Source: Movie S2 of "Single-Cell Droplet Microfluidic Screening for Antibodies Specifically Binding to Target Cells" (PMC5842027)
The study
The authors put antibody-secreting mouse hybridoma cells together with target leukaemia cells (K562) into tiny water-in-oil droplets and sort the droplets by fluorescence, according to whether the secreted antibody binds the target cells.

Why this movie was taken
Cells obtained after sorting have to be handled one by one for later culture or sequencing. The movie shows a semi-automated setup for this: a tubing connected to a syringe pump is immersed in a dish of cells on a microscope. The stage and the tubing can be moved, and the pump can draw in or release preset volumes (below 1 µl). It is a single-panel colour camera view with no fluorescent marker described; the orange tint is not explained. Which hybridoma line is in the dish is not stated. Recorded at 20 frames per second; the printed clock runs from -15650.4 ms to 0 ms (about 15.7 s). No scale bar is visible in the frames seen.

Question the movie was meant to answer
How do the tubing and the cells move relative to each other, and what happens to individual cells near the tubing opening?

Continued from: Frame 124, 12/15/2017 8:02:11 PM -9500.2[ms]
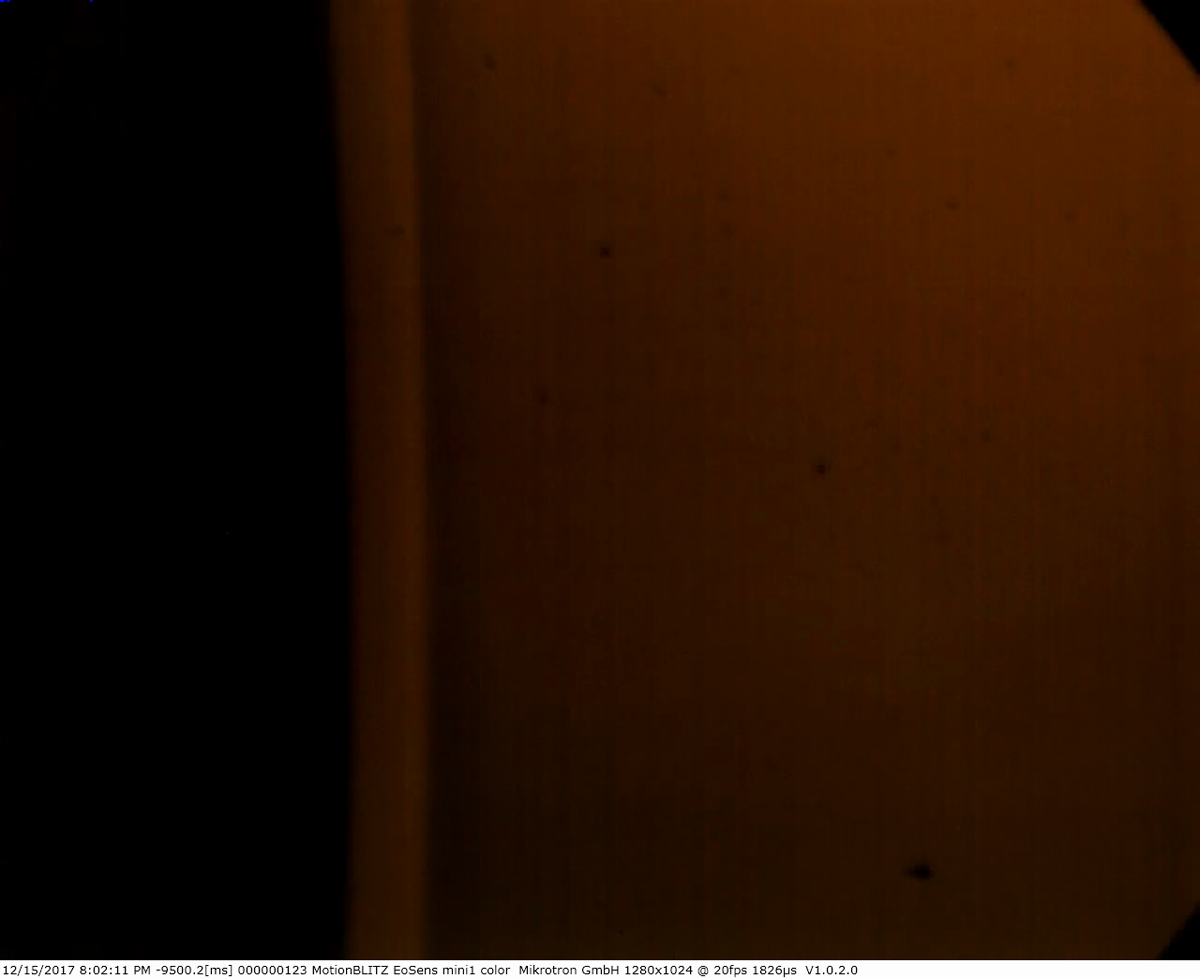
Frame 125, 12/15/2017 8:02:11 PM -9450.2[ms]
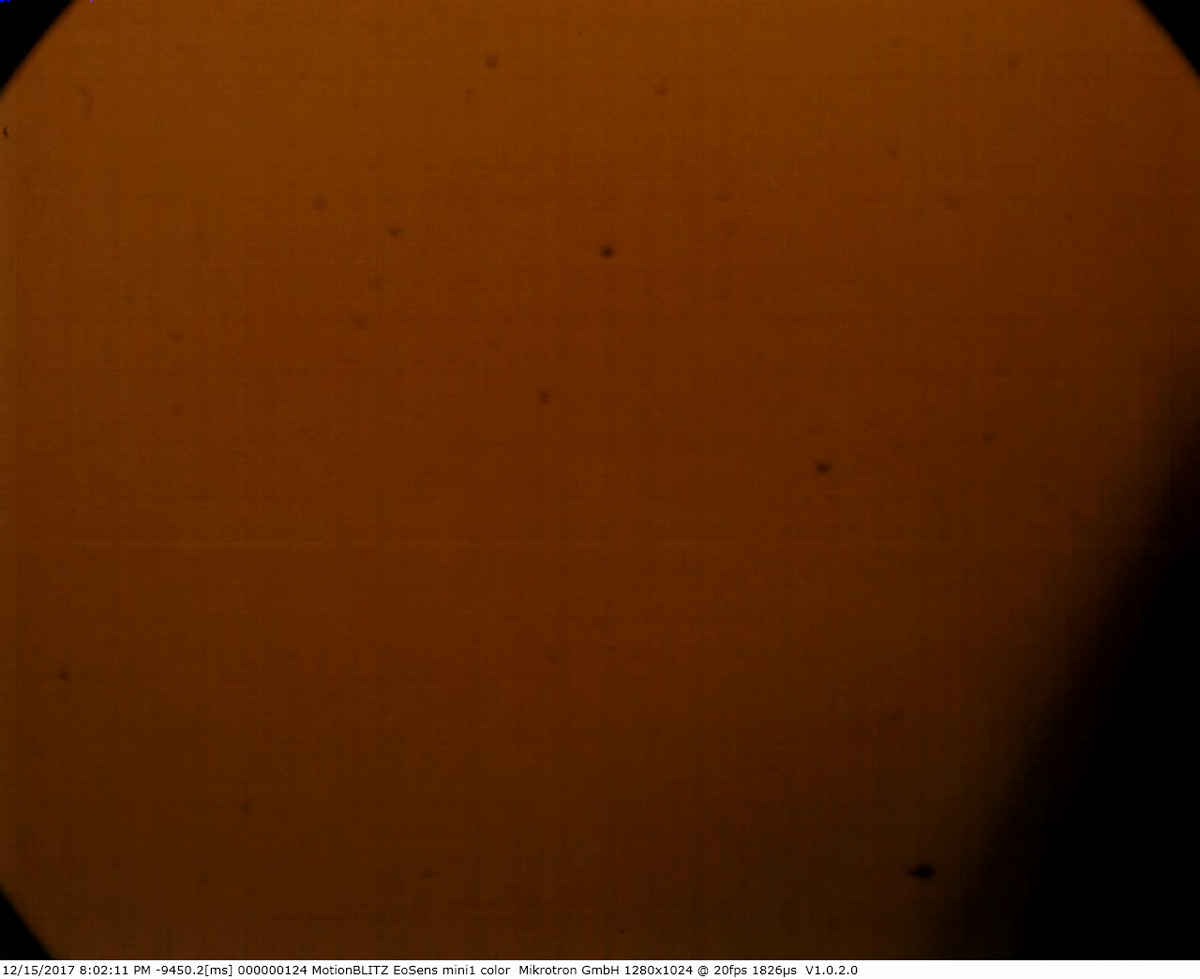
No cells are visible now that the stage has moved past the opaque wall, so the population left behind is probably on its far side. Within 50 ms the wall gives way to a broad lit area, with a slanted, heavily blurred dark edge on one side. That edge could be another part of a dish or well wall, or something above the focal plane such as the tubing or its holder, and one frame cannot tell these apart.

The area may be a gap between vessels or the start of a receiving well. If it is a well, an empty one would suit the purpose, since resident cells would spoil the one-cell origin of a later culture or sequence. Emptiness is not proven, because fast stage motion or poor focus could hide cells. The captured cell is not seen and nothing is seen being released, so its whereabouts and condition remain inferred.

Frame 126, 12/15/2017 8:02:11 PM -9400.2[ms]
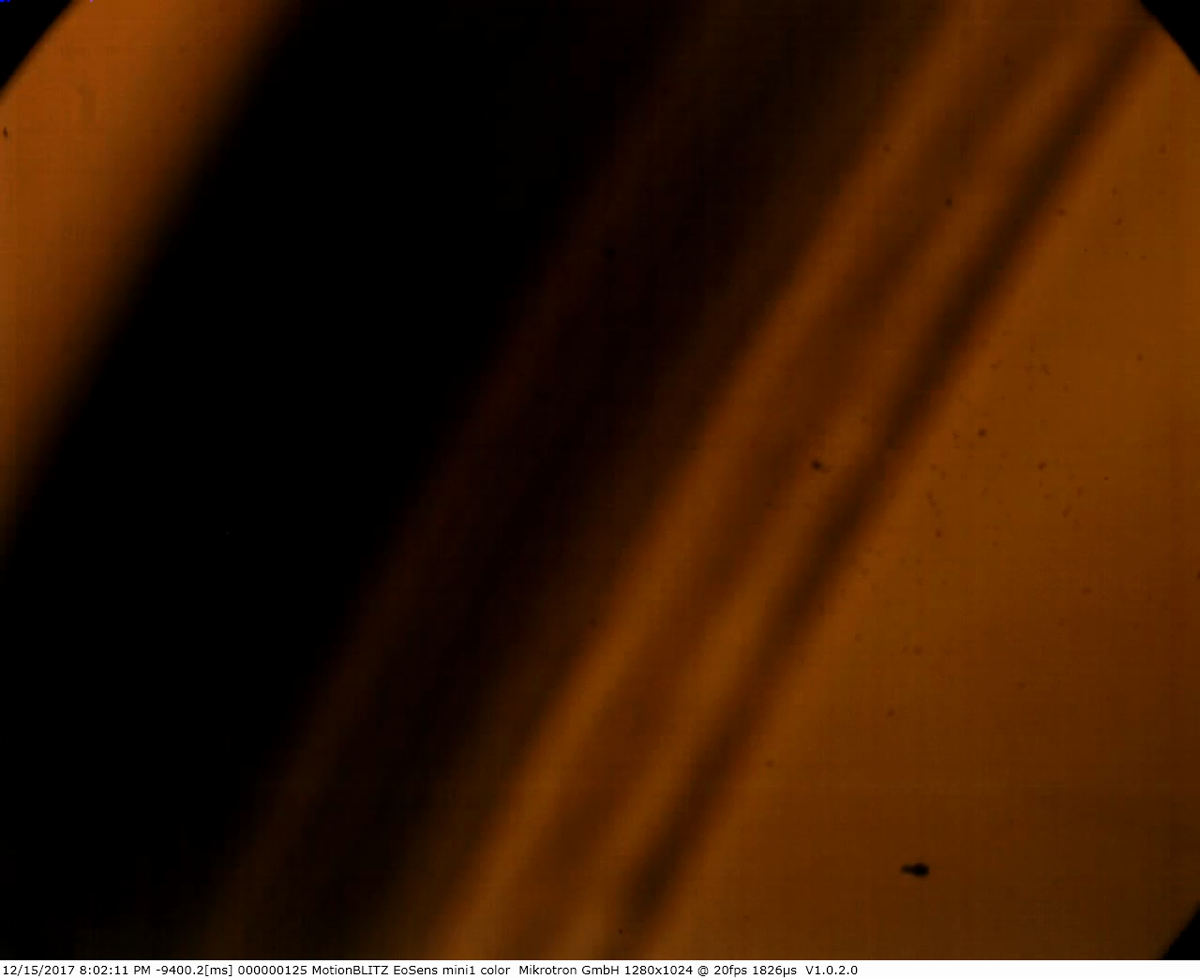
The sorted cell's new surroundings may be coming into view: the stage seems to be carrying a second wall past the objective, so the picked cell would be separated from the population it left by more than one solid barrier. The slanted edge of the previous frame has swept across most of the field in 50 ms as a broad opaque band, followed by thinner parallel bands and a lit area. That favours a vessel wall over the tubing, and makes the earlier lit area more likely a gap between walls than a receiving well. The thinner bands are probably light bent by the wall's edge or by liquid climbing it.

No round, refractile cells or streaks like those of the source dish appear beyond the wall. The specks there are probably still dirt, since the main ones barely shift while the wall crosses. A cell-free receiving well would preserve single-cell origin, but neither its identity nor its emptiness is established, and no release is seen.

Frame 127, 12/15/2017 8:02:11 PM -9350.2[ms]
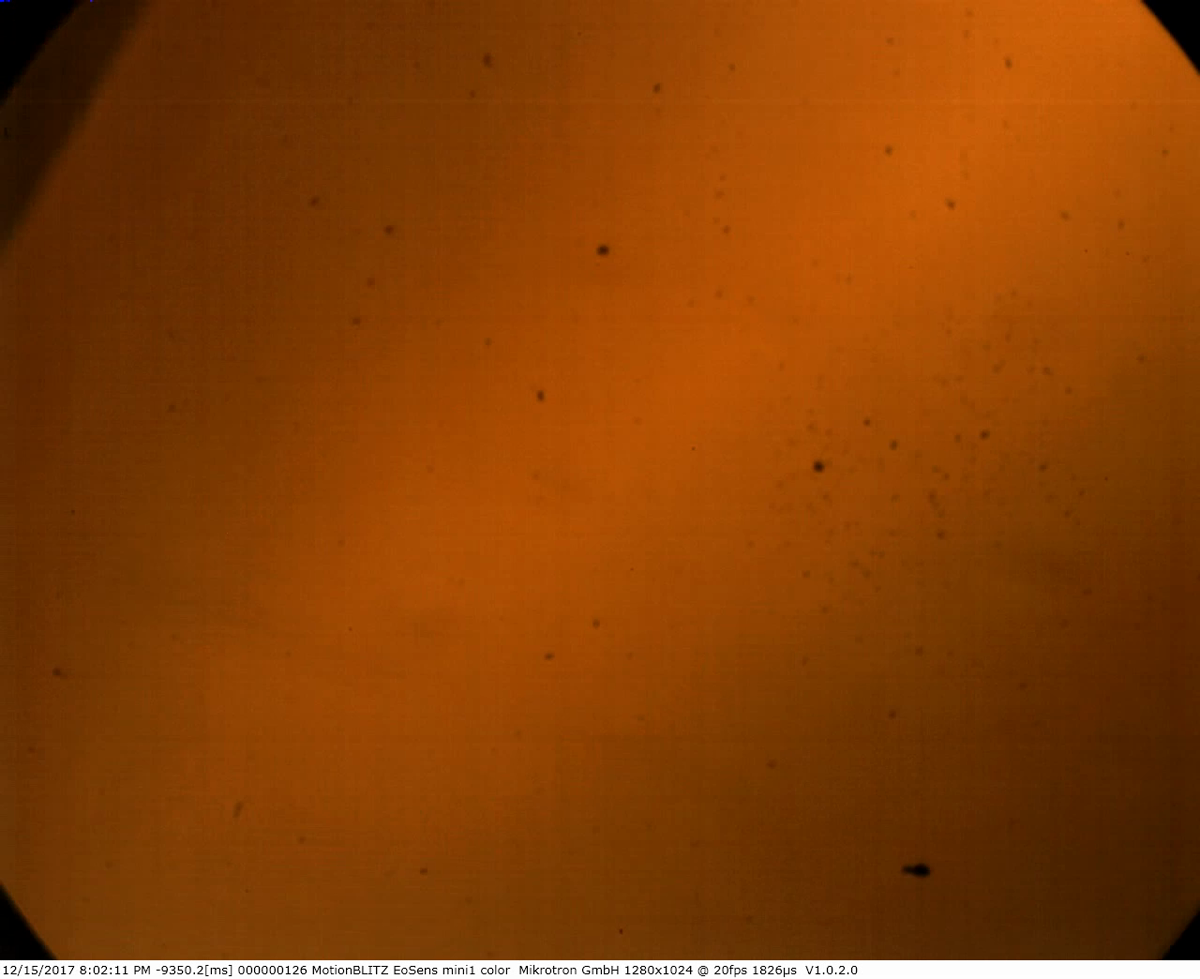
The picked cell's likely destination now fills the view: the wall has almost cleared the field within 50 ms, leaving a continuous lit floor with only a dark remnant at one edge. Its width makes a receiving well more likely than another narrow gap, though the vessel cannot be identified. No round, refractile bodies or parallel streaks like those in the source dish are visible. A cell-free well is what single-cell culture or sequencing needs, because any resident cell would break the link between one antibody and one producer.

Emptiness is still not proven, since cells moving this fast, or lying out of focus, could be smeared into the uneven background. The dark specks stay where they were while the wall sweeps past, so they are dirt in the optics, not cells in the well. Neither the tubing nor the captured cell is in view, so no deposit has been seen.

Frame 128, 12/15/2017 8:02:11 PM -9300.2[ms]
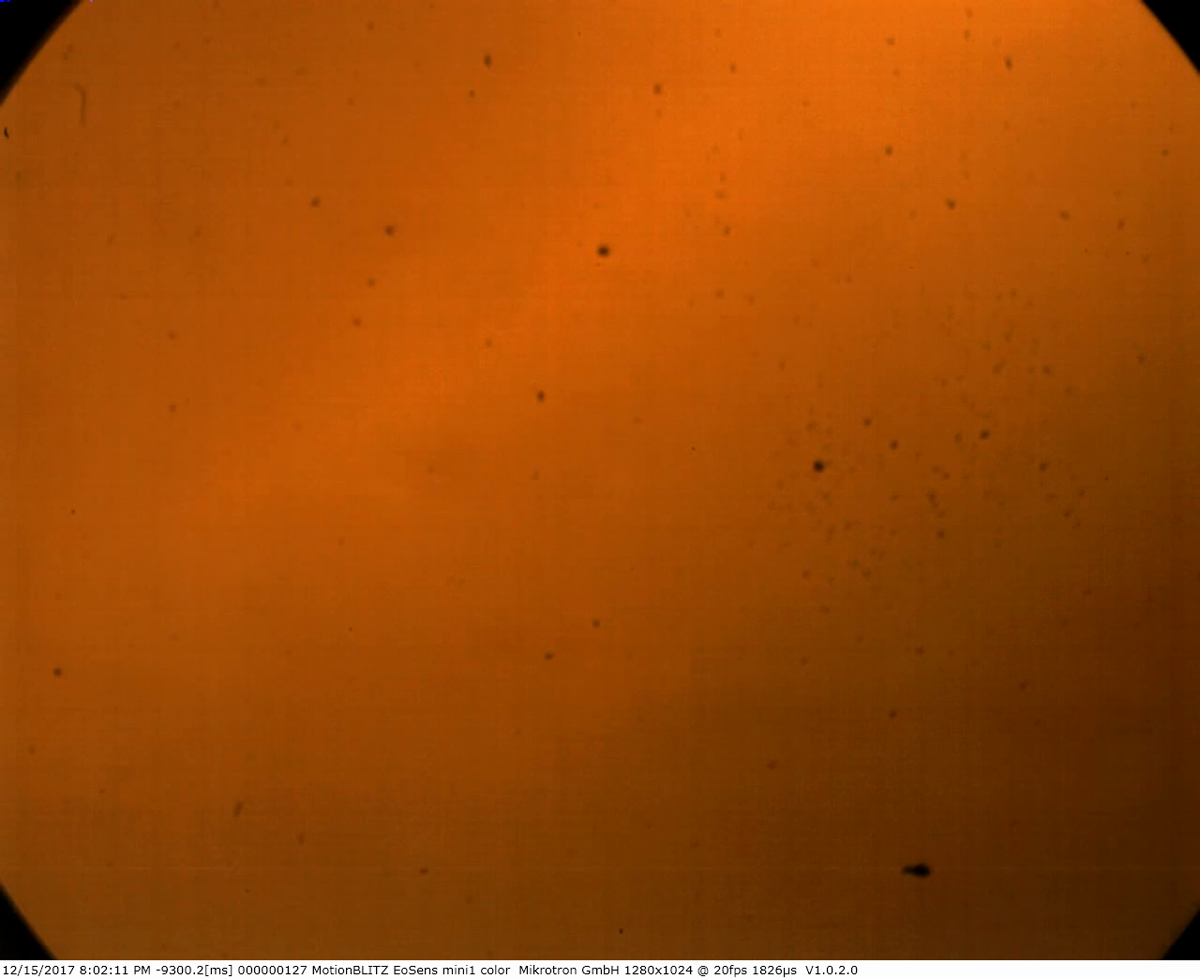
The picked cell's presumed destination still shows no other cells as the wall's last remnant leaves the field, so nothing yet threatens the link between one antibody and one producer. The lit area brightens over these 50 ms, most strongly where the wall had been, because the wall no longer blocks the lamp. The smooth shading also shifts, which suggests the vessel is still moving under a curved liquid surface, although the presence of liquid is not proven.

The printed exposure is about 1.8 ms. At the speed the wall crossed, an in-focus cell should leave only a short streak, a few per cent of the field wide, as the source cells did. No such streaks appear, which makes a crowded, focused layer of cells unlikely, but a few faint or out-of-focus cells could be missed. The captured cell and tubing remain out of view, and no release is seen.

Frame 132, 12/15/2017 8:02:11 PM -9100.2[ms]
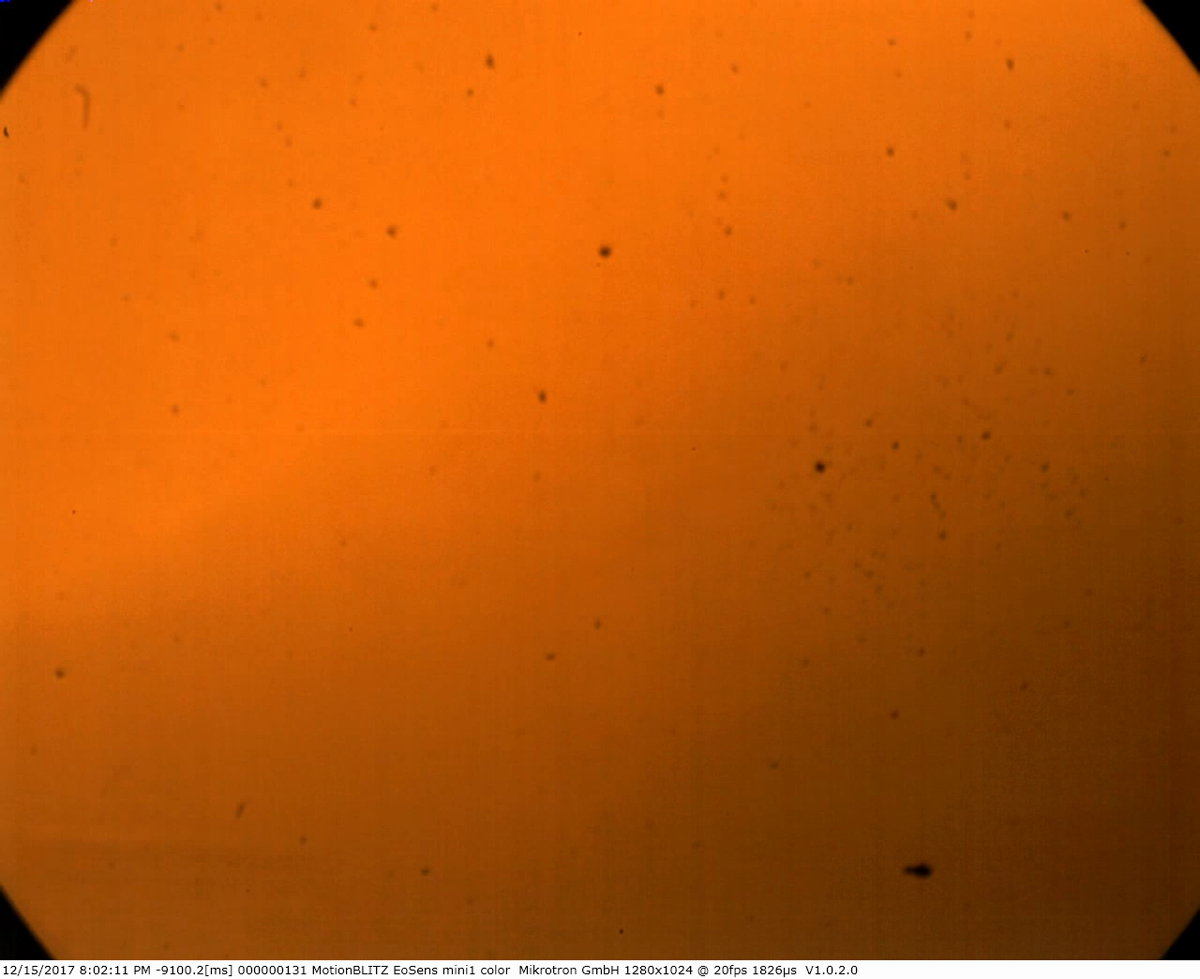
The picked cell's presumed destination still shows no recognisable resident cells, and no deposit has begun, because the vessel is still being moved into place. Over these 200 ms a few blurred dark marks, several cell diameters long and out of focus, appear at new places in successive frames while the specks in the optics stay put. They are probably scratches or dirt on the vessel, and their passage shows real stage motion. They are larger and darker than the source cells, but an out-of-focus clump cannot be excluded.

The broad bright zone drifts in the same sense from frame to frame, and the side from which the wall cleared brightens, most likely because a curved liquid surface moving with the vessel bends the lamp light. Several successive frames now lack round, refractile bodies or the short parallel streaks the source cells made, which modestly strengthens the case against a crowded layer of cells. The captured cell and the tubing mouth remain out of view, so the cell's position and viability are still unknown.

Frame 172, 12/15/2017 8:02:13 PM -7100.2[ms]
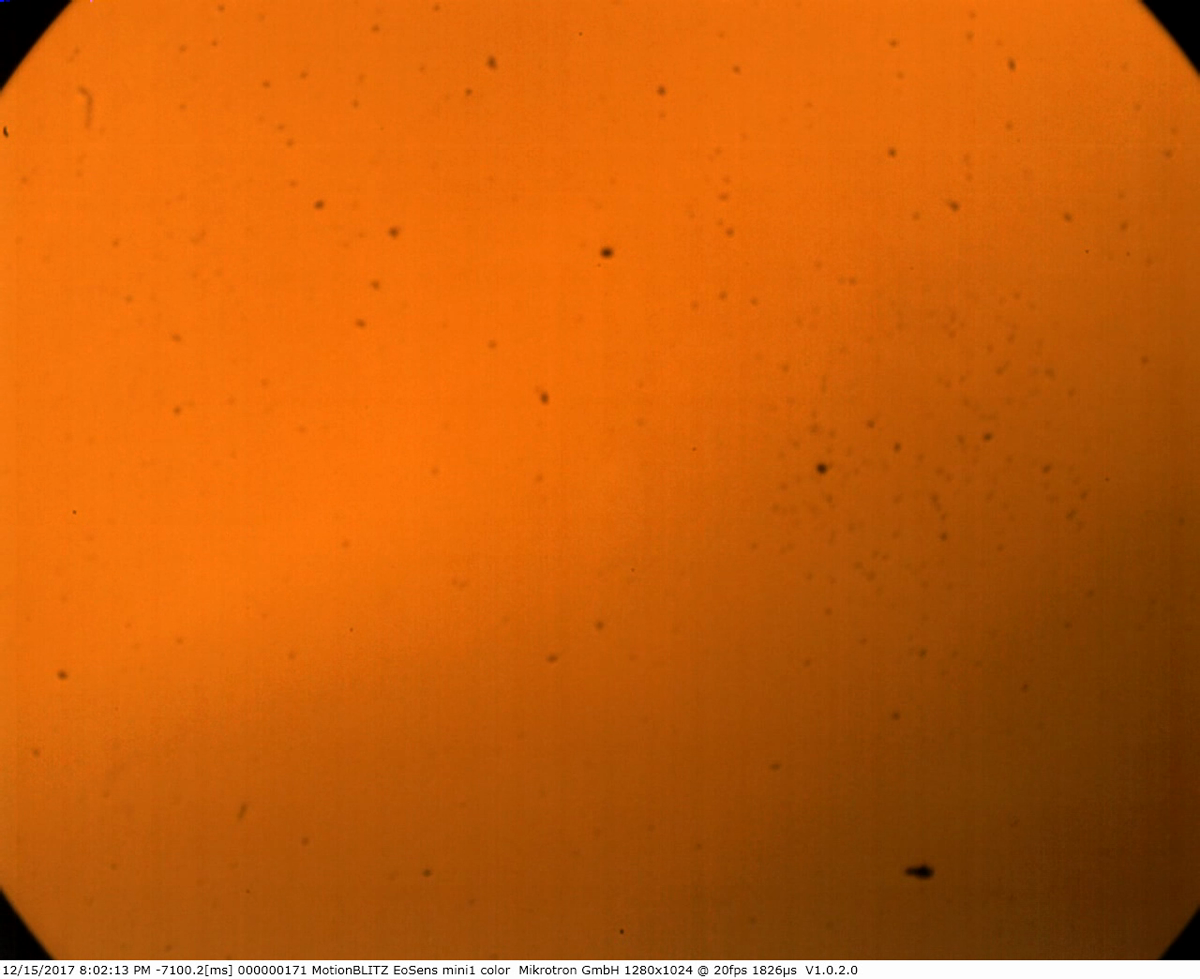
The transfer has paused, with no deposit visible: over these two seconds neither the picked cell nor the tubing mouth comes into view. More of the blurred, out-of-focus marks cross the field, in changing directions, until about -8250 ms and none after, so the stage seems to make its last adjustments and then stop within the first second. The shading keeps fluctuating until about -7700 ms and then holds, as a liquid surface settling after the move would.

This stillness strengthens the case for an empty destination, because motion can no longer smear out cells, yet no round, refractile bodies appear and none of the blurred marks remains obvious. Focus remains the main loophole, since the floor here may lie at a different height from the source dish and floating cells could be missed. If the cell is still in the tubing, it is probably waiting in its small volume of medium while the tubing is positioned. A few seconds there should cost a suspension cell little, but its condition cannot be seen.

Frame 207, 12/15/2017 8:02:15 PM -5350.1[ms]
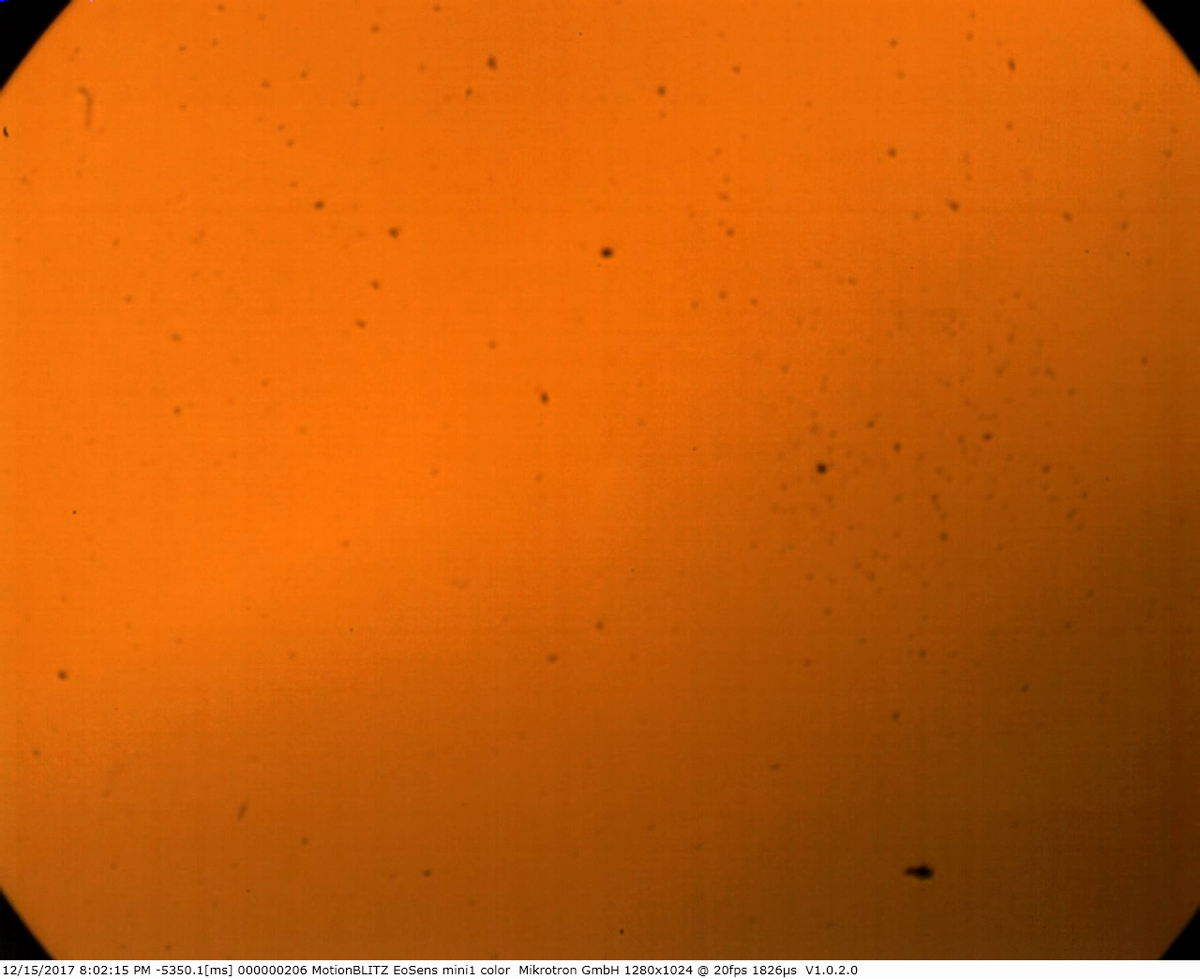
The system does not visibly change over these 1.75 s: no round, refractile cell appears, the tubing mouth stays out of view, and the shading holds steady, so vessel, liquid surface and tubing are probably all at rest. A tubing being lowered through the lamp light should shift that shading, so its approach has probably not begun, or is happening outside the light path.

The empty view does not by itself rule out a release above the focal plane. A cell of this size, slightly denser than medium, should sink only several micrometres per second, so one expelled even a fraction of a millimetre up would need tens of seconds to settle into focus unless the expelled medium carried it down. The simpler reading is that the captured cell is still waiting in the tubing, but neither its position nor its viability can be seen.

